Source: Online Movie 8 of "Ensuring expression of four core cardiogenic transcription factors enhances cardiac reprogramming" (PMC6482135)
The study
The authors use retroviruses to force mouse embryonic fibroblasts to express cardiac transcription factors, aiming to turn them into induced cardiomyocyte-like cells. They compare three factors (Gata4, Mef2c, Tbx5; GMT) with four (the same plus Hand2; GHMT), looking at sarcomere proteins, structure and function.

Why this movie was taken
It is one of four live-cell movies (two GMT, two GHMT) of fibroblasts from Titin-eGFP reporter knock-in mice; this one is a GHMT example, filmed two to three weeks after transduction. Green is Titin-eGFP: eGFP is inserted into M-band exon 6 of the sarcomere protein titin, so it marks the M-band where sarcomeres are present. In this study the factors were delivered on vectors also carrying mCherry and tagBFP, but only the green channel is shown here. Single panel, 30 frames, 512 by 512 pixels. The frame interval is not stated, and no clock or scale bar is visible in the frames supplied.

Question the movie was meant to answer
How is Titin-eGFP arranged in these living cells, and what, if anything, does the labelled structure do over time?

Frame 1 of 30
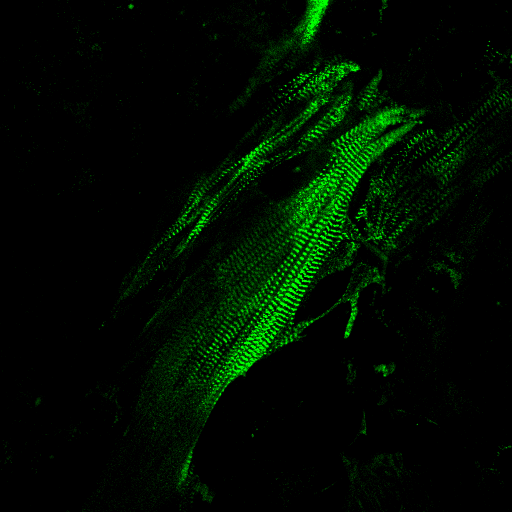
These fibroblasts, forced to express Gata4, Hand2, Mef2c and Tbx5, have at least partly switched on a muscle programme, because they make titin and have built it into sarcomeres. Titin is a giant elastic protein that spans each half-sarcomere from Z-disc to M-band, helping to centre the myosin filaments and giving the sarcomere passive spring. Since eGFP sits near titin's M-band end, each stripe should mark the middle of one sarcomere, and stripe spacing reports sarcomere length. In working muscle, calcium lets myosin pull actin inward, so neighbouring M-bands draw together and then spread apart as the cell relaxes. The movie can test whether these sarcomeres do that.

At this moment the large central cell holds many parallel myofibrils along its long axis, with M-bands aligned side by side into broad stripes, most strongly along one edge. A dark oval beside them is probably the nucleus, which excludes titin. Assembly is uneven: the neighbour on one side carries thinner, separate striated bundles, while the one on the other has shorter fibrils running in several directions. Toward the central cell's tapering far end the signal is diffuse, perhaps unassembled titin or fibrils out of focus. One frame shows sarcomere architecture, but not whether it contracts.

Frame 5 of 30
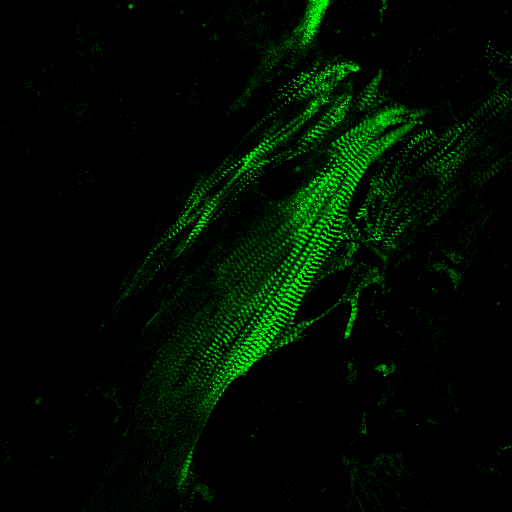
The sarcomeres are beating, in twitches shorter than one frame. In frames 2 and 5 part of the multidirectional neighbour jumps about a quarter of a sarcomere length along its fibrils, and in frame 3 short stretches of the central cell and of the thin bundles shift too; each is back in line in the next frame. Because the image is probably scanned line by line, a beat shows as a narrow band of displaced stripes rather than as a whole cell shortening.

The thin process beside the central cell does not move, so this is not stage or scanner jitter. The likeliest cause is calcium release that frees actin for myosin to pull on, followed by quick relaxation, though calcium is not imaged. These cells have therefore gone further than most: in other reprogramming work, most transduced fibroblasts make cardiac proteins without gaining contractile structure or function (PMC6800441). The resting spacing and register are the same after each twitch.

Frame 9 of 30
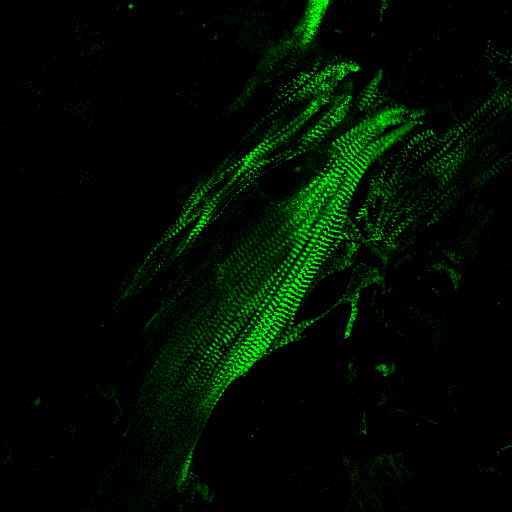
The beating continues, and the thin bundles shorten toward their own middle. In frames 6 and 7 a stretch near their lower-lying ends, beside the tapering side of the cell, jumps toward the bundle centre by roughly a quarter to a third of a sarcomere length, and is back in place a frame later. In frame 9 the near end of the multidirectional neighbour shifts away from the central cell, inward toward its own body. That is what active pulling predicts; drag from a beating neighbour would be less likely to move each cell toward its own interior.

The central cell moves less: only a few M-bands step out of line in frame 9. Its free edge keeps a smooth inward curve, as in other adherent cells pulling steadily on their attachments, so firm anchorage probably limits how far its sarcomeres can travel. Force itself is not measured. Between twitches all fibrils return to the same place, so nothing is being rearranged.

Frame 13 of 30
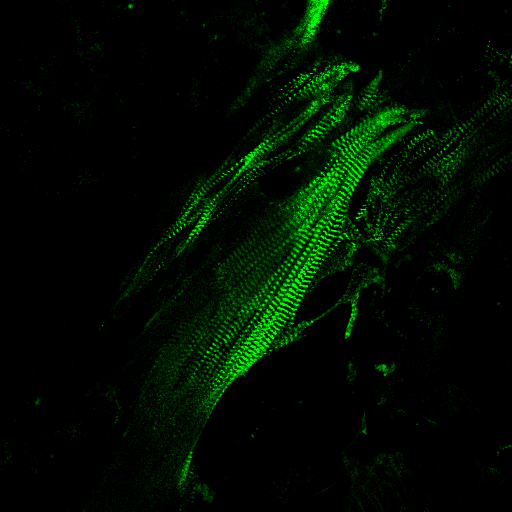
The cells keep twitching through frame 13. In frame 10 the near end of the multidirectional neighbour again jumps inward by close to a third of a sarcomere length, much as it did in frame 9. In frame 11 the two halves of the thin bundles are displaced toward each other within one scan, the pattern expected of sarcomeres shortening between two held ends. The central cell joins in with smaller steps, of about a seventh of a sarcomere length, in frames 10 and 13.

Repeated beating does not visibly remodel the myofibrils. Beside the probable nucleus, the central cell's mottled patch stays equally irregular, while the neat stripes along its free edge return to register after each twitch. The patch is probably fibrils not yet aligned sideways, or fibrils overlapping within the optical section. Neighbouring myofibrils are normally linked at their Z-discs, which would help restore alignment. A fixed pattern need not mean fixed molecules: in cardiomyocytes titin exchanges within hours (PMC11651650), which this movie could not show.

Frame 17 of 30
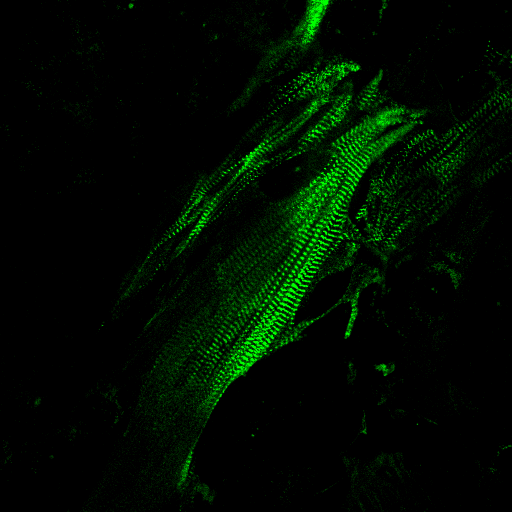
The beating persists, but the striated parts of the field do not contract as one. In frame 14 a short run of M-bands in the central cell shifts toward its tapering end by about a sixth of a sarcomere length, while the thin bundles and the multidirectional neighbour are displaced at other moments. In frames 15, 16 and 17 the thin bundles twitch again; in frame 16 their two ends move toward each other within one scan, as shortening sarcomeres should. These are coordinated shifts of several neighbouring stripes, so focus or noise does not explain them.

The forked end of the central cell shows no clear shift in this interval, although M-bands further inside move. Its distinct stripes give way there to dense, poorly resolved titin where the bundles taper. Elsewhere, myofibrils end at adhesions, where young sarcomeres can be short and irregular, so this may be a less mature, firmly anchored zone; tilted or overlapping fibrils would look similar. No stripes visibly appear or lengthen the bundles.

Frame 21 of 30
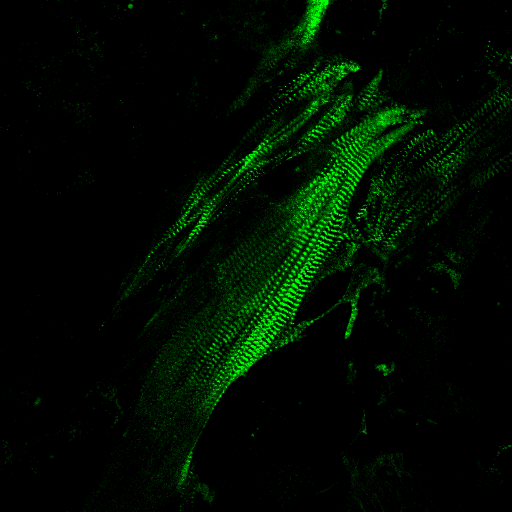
The central cell's own sarcomeres now twitch plainly. In frame 18 a row of M-bands along the main bundle steps toward its tapering end by about a sixth of a sarcomere length, and in frame 19 another stretch, nearer the nucleus, steps about a fifth. Both are back in line in the following frame. The well-aligned bundle is therefore contractile, though its stripes travel less far than those of the thin bundles, probably because many parallel myofibrils share one firmly anchored load.

The multidirectional neighbour twitches as well, with stripes shifting in frame 18. Its short fibrils still fan out at different angles, so their pulls would partly oppose one another, whereas the central cell's parallel myofibrils can add their force along its length. Organised beating and organised direction are thus separate steps in building a heart-like cell. In other cultured muscle cells, shape and adhesion sites guide alignment, so the neighbour's broader outline may give weaker cues; that is a guess, since adhesions and actin are not labelled.

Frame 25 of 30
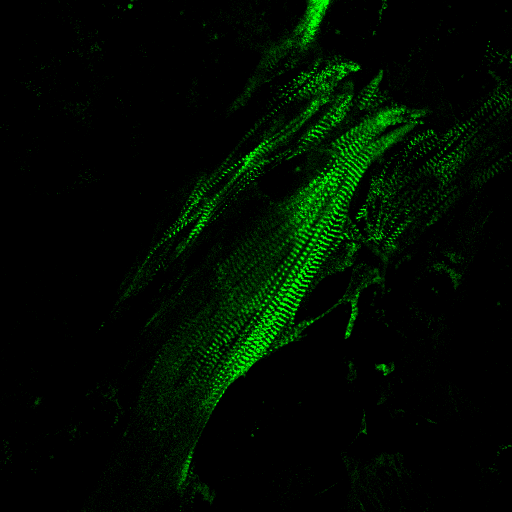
The central cell gives its clearest beat at frame 22. A patch of M-bands beside the free edge buckles out of register: some shift toward the forked end, and those just beyond shift toward the tapering end, each by about a sixth of a sarcomere length. By frame 23 the stripes are straight again. Opposite shifts so close together suggest that some sarcomeres shorten while others are stretched, unless the scan caught two phases of one beat. In stem-cell-derived cardiomyocytes on stiff surfaces, anchored cells shorten little overall while their sarcomeres compete in just such a tug-of-war (PMC13574337).

The thin bundles twitch again in frames 23 and 25, and in frame 25 their two ends move inward within a single scan. The neighbour's fibrils shift in frames 23 and 25.

The thin process joining the central cell's edge to nearby cell material stays in place throughout, neither tugged nor slackened. It carries titin-channel signal without clear stripes, perhaps unassembled titin or autofluorescence.

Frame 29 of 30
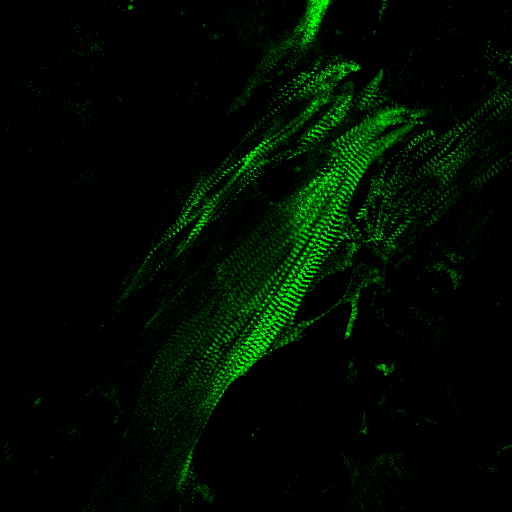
The sarcomeres are still beating late in the movie. The thin bundles jump in frames 26, 27 and 28, and the multidirectional neighbour's fibrils jump in frames 27 and 29, by about a quarter of a sarcomere length or more; the central cell is nearly still in this interval. Fibrils return to their former spacing and register each time, so relaxation is complete and beating neither disorders nor visibly remodels them. The gradual dimming is within what bleaching would produce.

Across the frames so far, Titin-eGFP is organised into regular, often laterally aligned M-bands that twitch briefly and repeatedly. Spontaneous beating implies more than ordered titin: membrane excitation or spontaneous calcium release, calcium reuptake, and thin filaments whose troponin responds to calcium must all probably work to some degree. The M-band tag reports none of them directly. The thin bundles, central myofibrils and multidirectional neighbour show no fixed timing relative to one another, so they probably follow separate rhythms rather than one coupled beat.

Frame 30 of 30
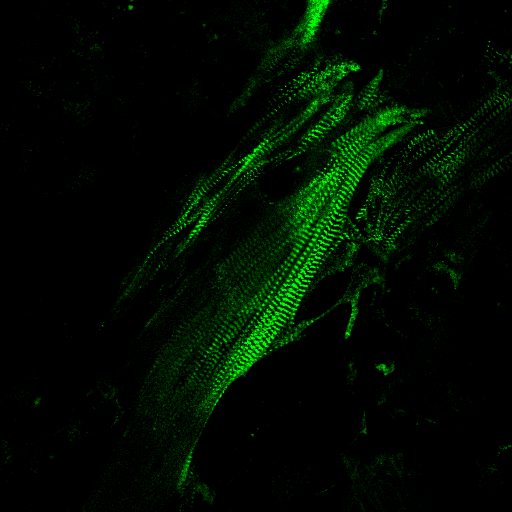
The sarcomeres end the movie still twitching. In frame 30 short stretches of the thin bundles and of the multidirectional neighbour are displaced along their fibrils, and a few M-bands toward the tapering end of the central cell step out of line by about a seventh of a sarcomere length. Around them the stripes keep the spacing and register they have held throughout, and the probable nucleus stays in place, so this is beating on a stable framework rather than rearrangement.

The thin bundles flank the probable nucleus opposite the main myofibrils, so both sets may belong to one broad cell. Their twitches do not coincide more often than chance, which favours separate cells or poorly coordinated regions of one cell. No membrane is labelled to settle this.

The movie thus supports ordered titin at the M-band that contracts spontaneously in brief, local twitches; their true rate remains unknown because the frame interval is not given.

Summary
These reprogrammed fibroblasts make titin, have built it into sarcomeres, and those sarcomeres beat. Titin spans each half-sarcomere from Z-disc to M-band, so the eGFP stripes mark sarcomere centres and their spacing reports sarcomere length. In beating muscle, calcium release lets myosin pull actin, and M-bands draw together and then spread apart. At frame 1 the central cell already holds long parallel myofibrils, with M-bands in register along its free edge. Thinner bundles lie across the probable nucleus, perhaps in the same cell, and a neighbour's fibrils run in several directions. Short stretches of stripes then jump along their fibrils and are usually back by the next frame: the thin bundles or the neighbour in nearly every frame, the central cell less often and most clearly at frames 18, 19 and 22. A thin unstriped process stays still. Resting architecture is the same at frame 30; only slight dimming accumulates, probably from bleaching. The interval is unknown, so these times are frame numbers only.

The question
The movie answers both parts. Titin-eGFP forms regular M-band stripes, from single-fibril rows to broad aligned arrays, with less ordered or unresolved titin in the mottled patch and at tapering ends. These stripes twitch spontaneously: by about a sixth of a sarcomere length in the central cell and about a quarter to a third in the thin bundles and the neighbour. Each twitch is shorter than one frame, so it appears as a narrow band of displaced stripes and is easy to mistake for flicker. The thin bundles' ends often move toward each other, as true shortening should. Between twitches nothing is visibly rearranged. The movie does not give the beat rate in seconds, the force or the calcium signal, and a single frame never shows a whole cell contracted.

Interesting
1. The central cell's M-bands move less than those of the thin bundles, and at frame 22 nearby stripes shift in opposite directions. On stiff surfaces, sarcomeres of stem-cell-derived cardiomyocytes compete in a tug-of-war while the cell shortens little (PMC13574337). The pattern is clear at frame 22, but a scan catching two phases of one beat could mimic it. Fast imaging of one bundle on soft and stiff gels would test this.

2. The central cell, thin bundles and neighbour show no fixed timing relative to one another. They may be electrically uncoupled cells, or regions of one cell with local calcium release. I am moderately sure of the lack of coordination and unsure of the cause. Calcium imaging with a membrane label, and staining for connexin 43, would separate these. Within the thin bundles, twitches tend to recur after about a fifth of a frame, so several beats probably fit into each frame.

3. Myofibril alignment differs strongly between cells in one dish, parallel in the central cell and multidirectional in one neighbour, yet both beat. Ordered direction is therefore not needed for beating, though it should decide how much force adds up. Differences in factor dose, age or cell shape could explain the contrast, but only a few cells are visible. Imaging mCherry and tagBFP as a guide to vector expression, with traction-force measurement, could link dose, alignment and contractility.

